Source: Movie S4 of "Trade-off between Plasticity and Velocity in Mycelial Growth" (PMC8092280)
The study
The authors grow hyphae of several fungal species in a PDMS device with channels 1 µm wide and 50 or 100 µm long, narrower than the hyphae, and ask how cell polarity and growth rate relate when cell shape is forced to change.

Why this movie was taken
To follow the polarity machinery at the tip in Neurospora crassa. The strain expresses GFP-tagged class III chitin synthase CHS-1 (green), a marker of the Spitzenkörper, the cluster of secretory vesicles at the tip of a growing hypha; CHS-1 is also known to localise at forming septa. Live cells in minimal medium, stage at 30°C. Top panel: DIC; bottom panel: GFP fluorescence of the same field. The caption gives one frame every 10 min, 50 min in total, but the file has 20 frames, so the timing is uncertain and the file may hold more than one sequence. No clock is printed. The bar is labelled 190 pixels; the caption gives 20 µm.

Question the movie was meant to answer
How do hyphal growth and the distribution of CHS-1-GFP behave when hyphae meet a channel narrower than themselves?

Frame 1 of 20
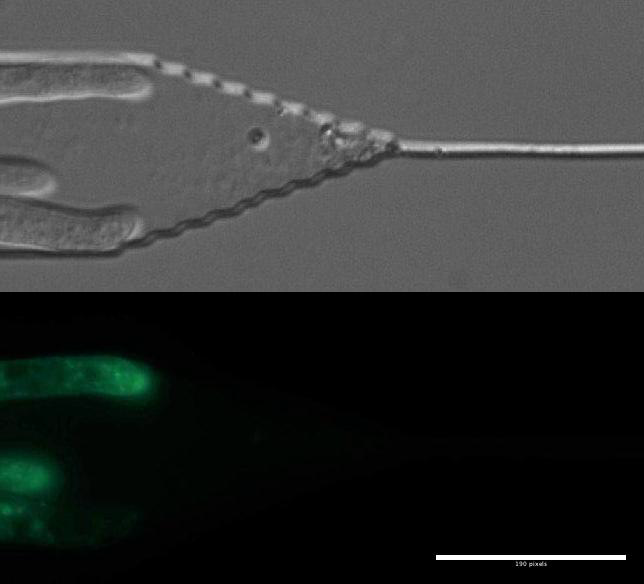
Three Neurospora crassa hyphae have grown into a tapering chamber and lie short of its outlet, a 1 µm channel that is still empty. Taking the bar as 20 µm, the uppermost hypha is roughly 4 µm wide, so any tip that enters must narrow several-fold.

A hypha is a turgid, walled tube that extends only at its apex. Microtubules and actin carry secretory vesicles forward, and in Neurospora these gather in the Spitzenkörper before fusing with the apical membrane, supplying new membrane and wall-building enzymes. CHS-1, a chitin synthase, travels in the small vesicles called chitosomes, so a compact apical spot of CHS-1-GFP reports focused secretion. The experiment asks whether that focus survives when the channel squeezes the tip while turgor and vesicle supply continue from behind.

For now the tips are rounded and unconfined at the front. In the uppermost hypha CHS-1 is enriched toward the apex, as expected of a polarised tip, though as a broad haze rather than a sharp spot; wide-field blur or a tip out of focus could explain that. The middle hypha glows diffusely. The lowest carries CHS-1 puncta farther back but little at its apex, perhaps because it is less active or lies out of focus. One frame cannot show which tips are extending.

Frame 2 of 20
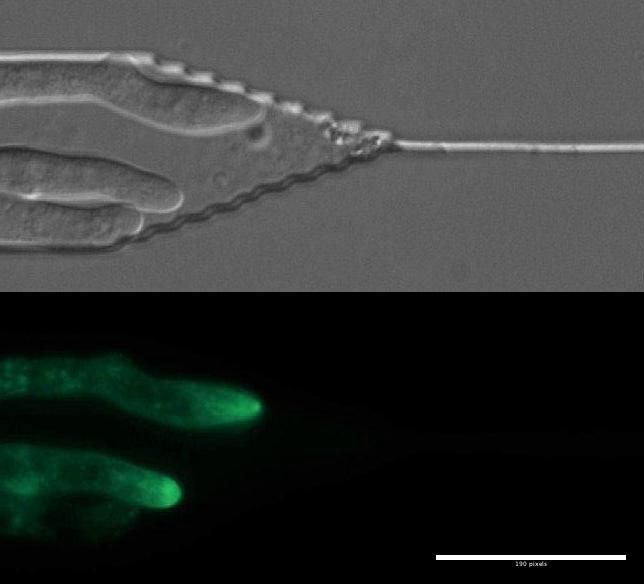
The upper and middle hyphae are extending by tip growth, while the lowest has stalled. Each active tip advances roughly 12 to 13 µm, and both carry CHS-1 concentrated at the apex: a cone narrowing to a small bright point in the upper hypha, a rounded cap in the middle one. This fits secretion focused on the growing apex, although sharper focus may account for part of the change from the earlier haze.

The lowest tip barely moves and still lacks apical CHS-1 even though its outline is now crisp, which favours low activity over the focus explanation raised earlier.

The upper hypha has met the sloping wall. It leaves a shoulder at the bend and continues along the wall toward the outlet, its front tapered but the region behind wider than before. Probably the obstructed apex swelled briefly under turgor, then its vesicle supply shifted to a new growth axis; the interval hides that sequence. Neither tip has yet entered the channel.

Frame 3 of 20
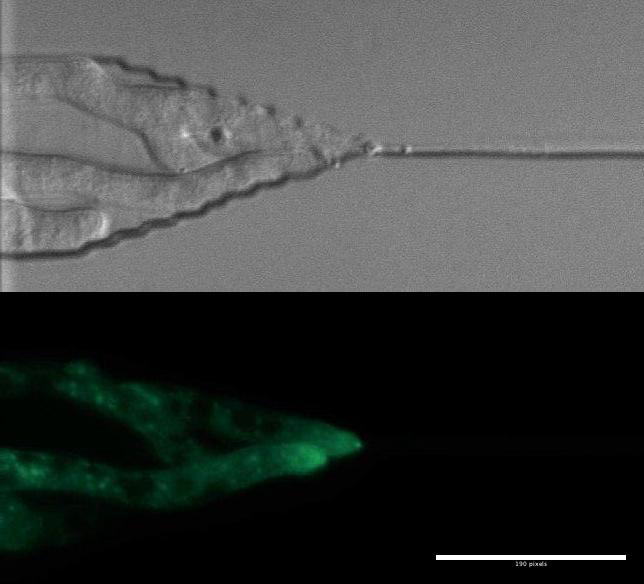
The upper and middle hyphae keep extending and now crowd the funnel's narrow end, the upper tip at the channel mouth and the middle one a few micrometres behind. Allowing for a shift of the field, they gain roughly 14 and 18–19 µm; the lowest gains nothing, supporting its stall.

CHS-1 stays apical in both growing tips as the space narrows. The upper apex is drawn into a slender cone ending in a small point of CHS-1, while the middle keeps a broader, rounded cap. Secretion therefore still appears focused, although the upper apex looks dimmer overall, through a smaller volume, altered focus or reduced CHS-1.

Behind its narrowing apex, the upper hypha has widened to about 8–9 µm, its flank bulging against the middle hypha. Probably turgor expanded wall that was still pliable, though a side outgrowth is possible. Dark gaps in its CHS-1 signal may be vacuoles. Neither tip has clearly entered the channel.

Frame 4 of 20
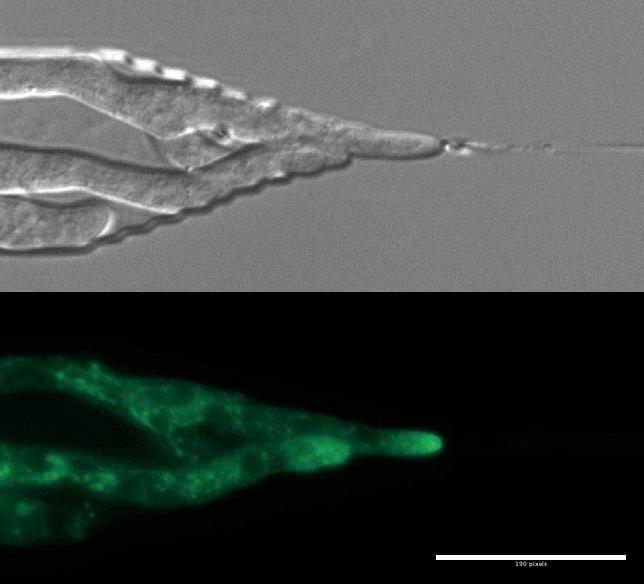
The upper hypha has entered the channel and keeps extending inside it, by roughly 8 µm after allowing for the field shift, less than the 14 µm of the previous interval. Confinement may be slowing it, though one interval is weak evidence. Granular material that lay in the funnel is now packed ahead of the tip and could add resistance of its own. The new portion of the hypha is about 2.5 µm wide, much narrower than the hypha behind but wider than the nominal 1 µm channel, so turgor is probably pushing the soft PDMS walls apart, with some blur adding to the apparent width.

CHS-1 remains concentrated at this apex, now as a bright, rounded cap rather than a small point. Vesicle delivery therefore continues through the constriction, although a changed focal plane could contribute to the new shape.

The middle tip gains only about 2 µm, probably because its neighbour occupies the outlet. It still holds a broad apical CHS-1 patch, so it has slowed without losing polarity.

An internal edge, clearer in this sharper view, separates a wedge from the upper hypha's main body. The wedge's outer border was already there one frame ago and faint CHS-1 runs along it, so the earlier 8–9 µm width probably included a side lobe.

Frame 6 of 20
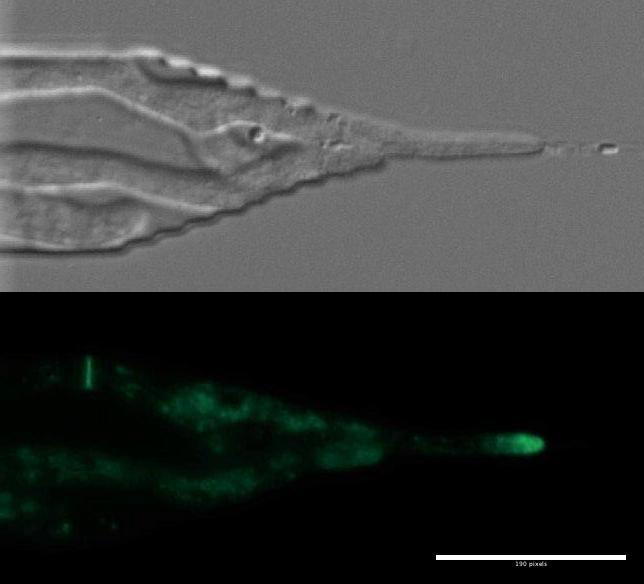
The leading hypha keeps extending inside the channel, but more slowly, and a septum is probably forming behind it. Measured from the channel mouth, its tip gains about 4 µm and then 3 µm in successive frames, against roughly 8 µm before, so slowing is now better supported if the frames are evenly spaced. Confinement is not the only possible cause: granular material reaches about 7 to 8 µm ahead of the tip and moves forward with it, so the hypha is pushing a plug along the channel. CHS-1 still fills a rounded cap about 5 µm long, while the segment behind it is dim. Apical delivery therefore persists as growth slows, though this broad cap does not show whether a compact Spitzenkörper remains.

Between the last two frames, a thin CHS-1 line appears across the same hypha, about 48 µm behind its tip. In Neurospora, CHS-1 gathers at the septation site about two minutes before the membrane grows inward and then follows the growing edge (PMC4011870), where it probably helps build the chitin cross-wall; refocusing may have sharpened the line.

The middle tip has stopped, and its apical CHS-1 now stands out less from the cell body, even allowing for overall dimming. My earlier note that it kept its polarity may no longer hold.

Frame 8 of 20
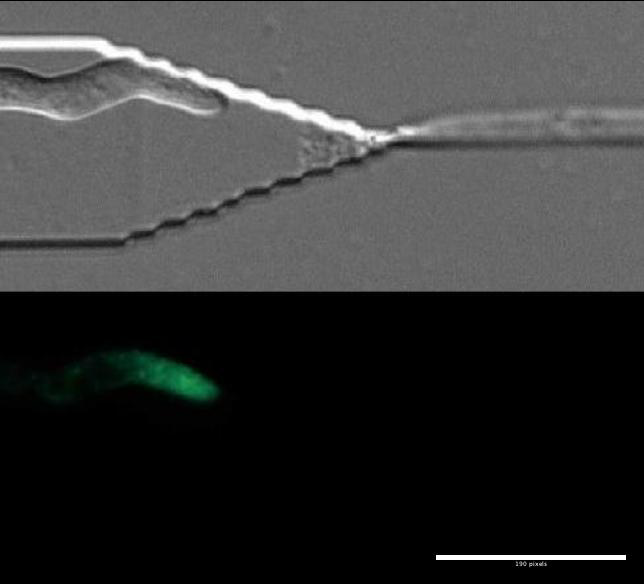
The leading hypha of the first group has all but stopped inside the channel before the movie switches to a different hypha in another chamber. In its last view the tip gains only about 0.5 µm, against about 3 µm before, yet CHS-1 still fills its apical cap. Polarised localisation therefore outlasts most of the extension, though the cap does not show whether vesicles still fuse there. The CHS-1 line farther back stays in place but dims. Its persistence favours a real septum, perhaps with CHS-1 leaving as the cross-wall matures, though bleaching or focus could also dim it.

The new hypha is still unconfined, about 4 µm wide and some 18 µm from the constriction. CHS-1 forms a gradient over its last 10 µm or so, strongest toward the apex, without a compact spot. Its wavy body probably records a growth axis that shifted repeatedly, the latest bend following contact with the sloping wall. The channel ahead looks wide but carries no detectable CHS-1, so its contents are unclear.

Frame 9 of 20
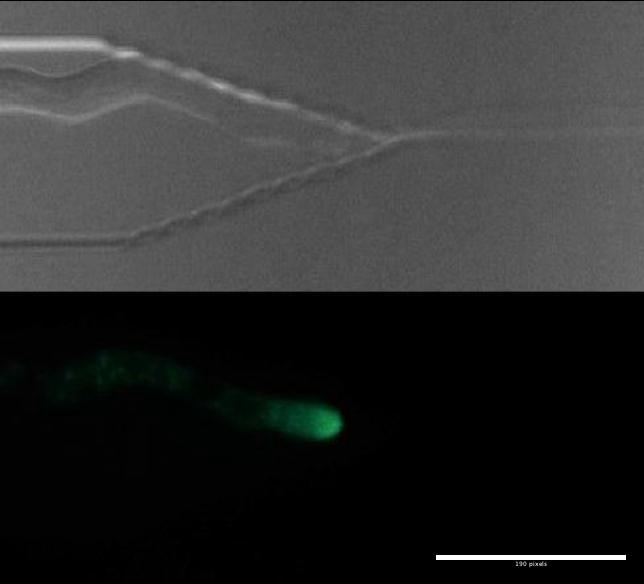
The new hypha is extending by tip growth and takes its CHS-1 with it. Its tip gains about 13 µm, close to the 12 to 14 µm per interval of the first group's leading hypha before its channel, and now lies roughly 5 µm from the constriction. The older bends stay in place, as expected if only the apical wall is still expanding.

CHS-1 now forms a rounded cap, brightest over the last 3 µm, with a tail fading over another 5 µm or so. The stretch that held the apical gradient one frame ago is dim, with scattered puncta. Most CHS-1 has therefore followed the advancing apex rather than remaining in older membrane, probably through continued forward transport and recycling. No distinct compact Spitzenkörper is resolved within the cap.

The tip has curved back toward the chamber's axis and is still about 3.5 µm wide. The walls converge to about that width here, so contact is probably beginning, though poor DIC focus leaves that unproven.

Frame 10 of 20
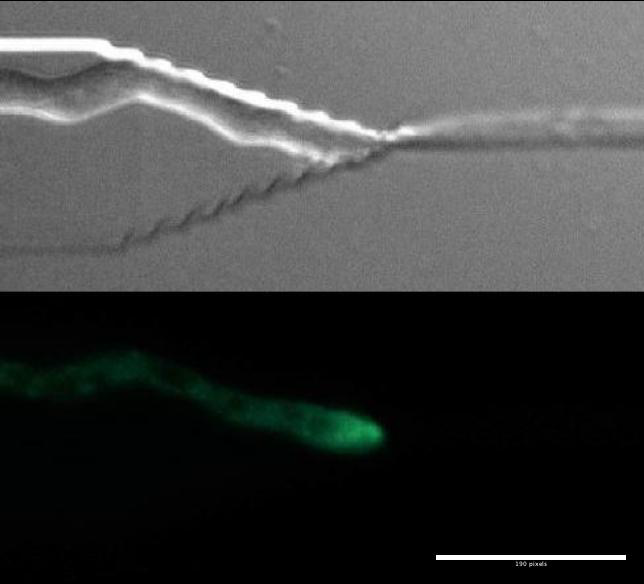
The hypha has wedged its apex into the channel mouth, and its extension has slowed as both walls close in. The tip gains about 4.5 µm against 13 µm before, so if the frames are evenly spaced, slowing begins before any length has clearly entered the channel. The sharper outline now supports the contact I suspected: the hypha lies along one wall and its other flank reaches the opposite one.

The apex has changed from a rounded dome to a tapered cone, while the region just behind it has broadened from about 3.5 to 4.5 µm. Probably turgor is moulding the still-pliable wall to the funnel, though refocusing may exaggerate the width.

CHS-1 stays strongest at the front of the cone, so apical delivery continues as the tip narrows. CHS-1 also looks brighter farther back, which could mean vesicles accumulating behind a slowed tip, but better focus is at least as likely. No compact Spitzenkörper is clearly resolved.

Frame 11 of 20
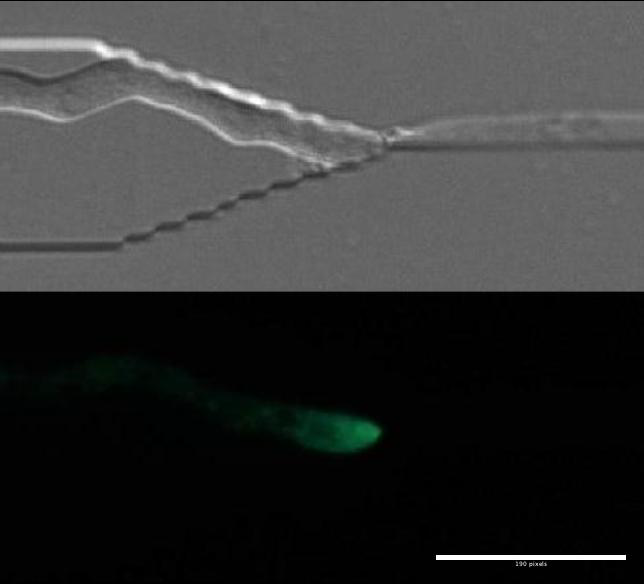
The hypha has stalled at the channel mouth while keeping CHS-1 polarised. After a gain of 4.5 µm in the previous interval, its tip makes no measurable advance, and the sharper DIC view shows its blunt front pressed against the narrowest point with both flanks on the walls. The wedged segment stays about 4.5 µm wide, so I see no swelling to suggest that turgor is diverting expansion sideways.

CHS-1 fills roughly the last 8 to 9 µm and is brightest at the apex, so its polarised localisation does not require fast extension. Ongoing vesicle fusion remains unproven.

The older region has dimmed to faint puncta even though DIC focus improved, so I no longer favour better focus as the reason it brightened before. Out-of-focus haze, or CHS-1 since moving forward, are likelier.

The channel ahead is only about 2 µm wide just past the mouth and about 3.3 µm farther in. Distinct granular material begins some 17 µm beyond the tip, too far away to be touching it, so the constriction itself is the likelier obstacle. Old hyphal remains that carry no CHS-1 and reach the mouth are not excluded.

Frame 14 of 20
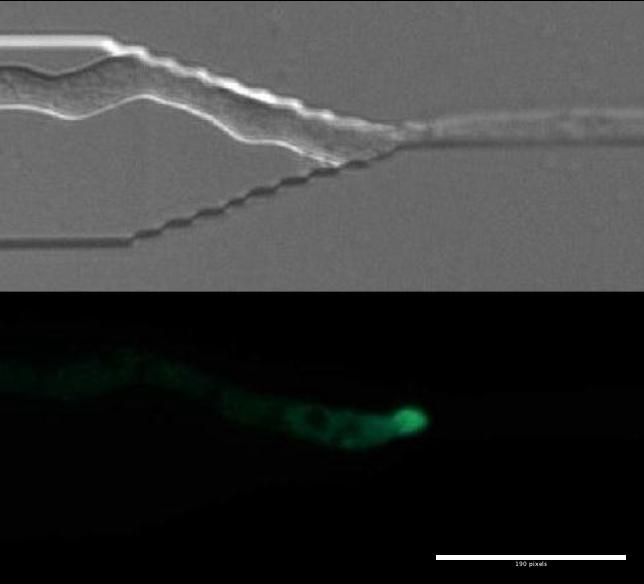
The hypha has pushed its apex through the mouth, so the stall I described was a pause rather than an arrest. Its tip first creeps forward by less than 1 µm per frame, drawing into a sharp, off-centre point of CHS-1, then gains about 3 µm in the last frame. Probably turgor and continued wall delivery opened the pinched PDMS, which would explain a slow build-up followed by rapid passage.

Beyond the pinch, the apex rounds into a bright CHS-1 cap about 2.5 µm wide, against about 4.5 µm for the segment behind. Polarised delivery therefore survives the squeeze, although the cap's shape probably also reflects turgor moulding the new wall; no compact Spitzenkörper is resolved.

Rounded CHS-1-poor gaps, probably vacuoles, now sit behind the taper. A faint edge in the channel coincides with the front of the CHS-1 cap, so it is probably the hypha's own apex; the granular material farther along the channel still lies about 13 µm ahead.

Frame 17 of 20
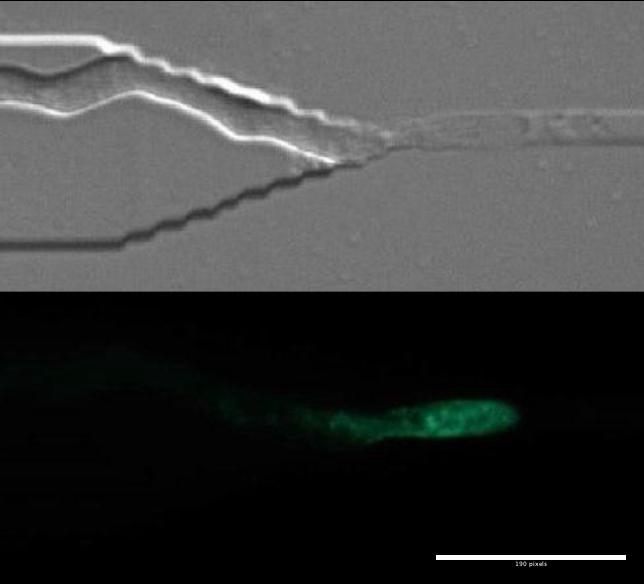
The hypha surges through the constriction and widens beyond it, then slows as CHS-1 loses its apical focus. Allowing for field shift, its tip gains about 6 µm and then only about 2 µm in each of the next two frames. The new segment swells from about 2.5 to 4 µm, stretching a part of the channel that was about 2.8 µm wide before it arrived and leaving a narrow waist at the mouth; turgor probably drove this expansion while its wall was pliable.

CHS-1 is first concentrated in a bright patch about 2.5 µm behind the tip. As the tip moves on by another 4 µm, this maximum stays within about a micrometre of the same place in the channel, becomes uneven, and finally spreads as a mottled signal through the front 10 µm. Bleaching or defocus could dim it but would not readily leave the maximum behind. Probably vesicles still reach the segment but are no longer gathered at the advancing apex, so polarity weakens while slow extension continues. Neurospora tips that press into and penetrate PDMS elsewhere also lose their Spitzenkörper (PMC6613077), so mechanical contact could be the trigger.

The apex is now about 2 µm short of the granular material in the channel, which has not moved.

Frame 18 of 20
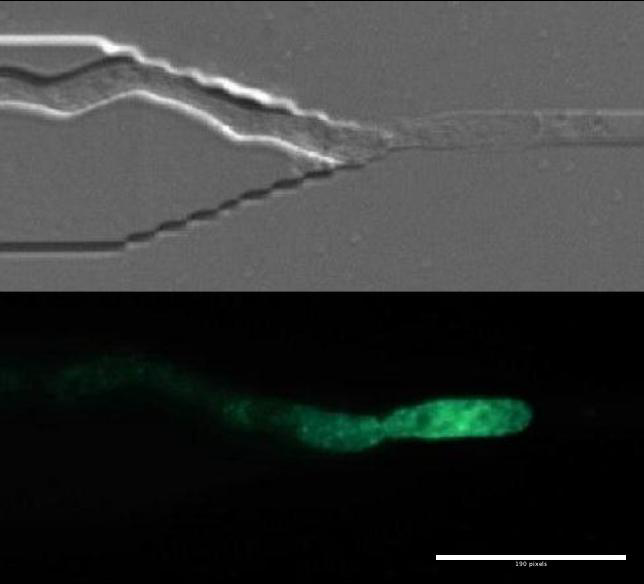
The hypha still creeps forward in the channel, but its CHS-1 is no longer concentrated at the apex, so extension continues with its polarity machinery dispersed. The tip gains only about 1.5 µm, in line with the previous slow steps, and the segment stays about 4 µm wide. CHS-1 is now brightest roughly 7 µm behind the tip, while the rounded apex itself is dimmer. A general gain in brightness, from focus or exposure, would not by itself move that maximum backward, so the loss of apical focus looks real.

CHS-1 also becomes more visible behind the waist, as a diffuse signal with puncta reaching back along the older hypha. Probably vesicles still arrive but are no longer captured and fused efficiently at one apical site, so they fill the cytoplasm; better focus on this region could account for part of the increase. Turgor with weak, scattered secretion may be enough for this slow advance.

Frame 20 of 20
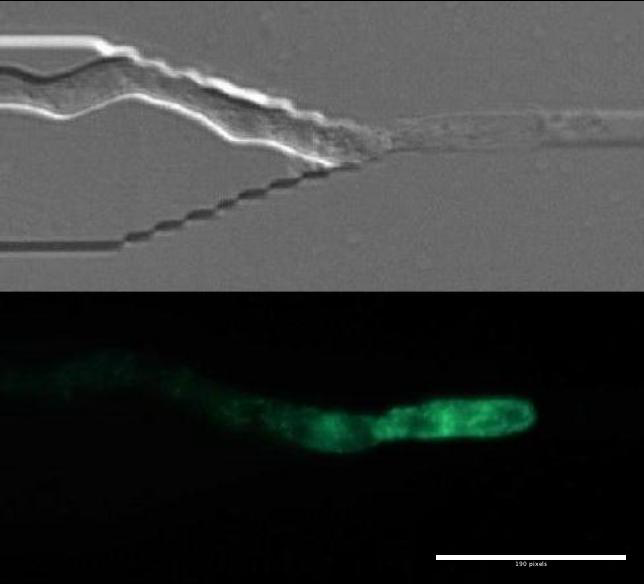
The hypha has almost stopped extending, and its CHS-1 remains dispersed without an apical maximum. After allowing for field shift, the tip gains less than 1 µm over two frames, against about 1.5 to 2 µm per frame before, so the creep that outlasted the loss of apical focus is now fading too. Its apex has come to rest almost against granular material that stays fixed in the channel, so an obstacle ahead could explain this last slowing as well as weakened secretion does.

CHS-1 now outlines the apex around a dimmer core, perhaps because it sits at the plasma membrane or because a vacuole has moved into the tip; growing Neurospora apices normally exclude large vacuoles. The brightest CHS-1, a transverse band about 9 µm behind the tip, lies close to where the apical patch was left when the hypha surged into the channel. It could be early septation, but it is broad and sharp only in this frame, so cytoplasm between CHS-1-poor vacuoles is at least as likely.

The first leading hypha stalled with its CHS-1 cap intact, whereas this one dispersed it before nearly stopping. Loss of focus may therefore accompany growth failure in the channel, but it is not required for a stall.

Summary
A Neurospora hypha grows by delivering vesicles to its apex, where new membrane and wall are added while turgor expands the pliable tip. CHS-1-GFP reports part of that delivery. The file holds two sequences; times assume 10 min per frame, which is unconfirmed.

In the first (frames 1–7, 0–60 min), two hyphae extend 12–19 µm per frame with apical CHS-1. The leader enters the channel by frame 4 (30 min), narrows to about 2.5 µm, and slows from 8 to about 0.5 µm per frame while keeping its CHS-1 cap and pushing granular material ahead of it. Its neighbour stalls behind it.

In the second (frames 8–20, 0–120 min of that sequence), another hypha advances 13 µm, slows at the mouth, pauses at frame 11 (30 min), and has squeezed through by frame 14 (60 min). It surges about 6 µm and widens to about 4 µm. By frame 17 (90 min) its CHS-1 has dispersed around a place the tip has left behind; by frame 20 (120 min) it has almost stopped, with CHS-1 outlining the apex.

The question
Partly answered. Both leading hyphae slow strongly on meeting the constriction and nearly stop within the channel. CHS-1 stays apical through entry (frames 4–7 and 10–14), so narrowing does not immediately abolish polarity. In the second hypha its maximum then stays put while the tip moves on, and CHS-1 spreads through the confined segment (frames 16–20) during slow extension. The first hypha stalls with its cap intact, so dispersal is not required for stalling, although its sequence ends too soon to exclude later dispersal. A companion movie of the same strain, with its own clock, agrees: one hypha crosses the channel mouth at about 40 µm per 10 min without slowing, then halts partway and keeps a CHS-1 maximum at its tip for about four hours. Slowing at entry is therefore not universal. Granular material ahead of both tips here is an alternative cause of their stalls. Few hyphae, uncertain timing, changing focus, no resolved compact Spitzenkörper and no wide-channel control prevent a causal conclusion. Neither tip is seen to leave the channel.

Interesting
1. A thin CHS-1 line appears across the first hypha about 48 µm behind its slowing tip (frame 6), then dims. It may be a septum triggered by slowed growth, or ordinary spacing. Moderately sure it is a septum, unsure of any link. Test with a chitin stain and septation timing in wide channels.

2. The second hypha pauses with polarised CHS-1, then surges past the mouth and stretches the channel from about 2.8 to 4 µm (frames 11–17). Turgor and wall delivery may build until the soft PDMS yields. Low to moderate confidence. Test with stiffer devices, osmotic shifts and faster imaging.

3. After the surge, the CHS-1 maximum stays about 7 µm inside the channel mouth while the tip advances about 6 µm more (frames 15–20), and CHS-1 finally outlines the apex around a dim core. The vesicle cluster may have come loose from the apex; Neurospora tips penetrating PDMS elsewhere also lose their Spitzenkörper (PMC6613077). Moderately sure of the uncoupling, unsure of its cause. Test by confocal imaging with vacuole, membrane and actin markers.

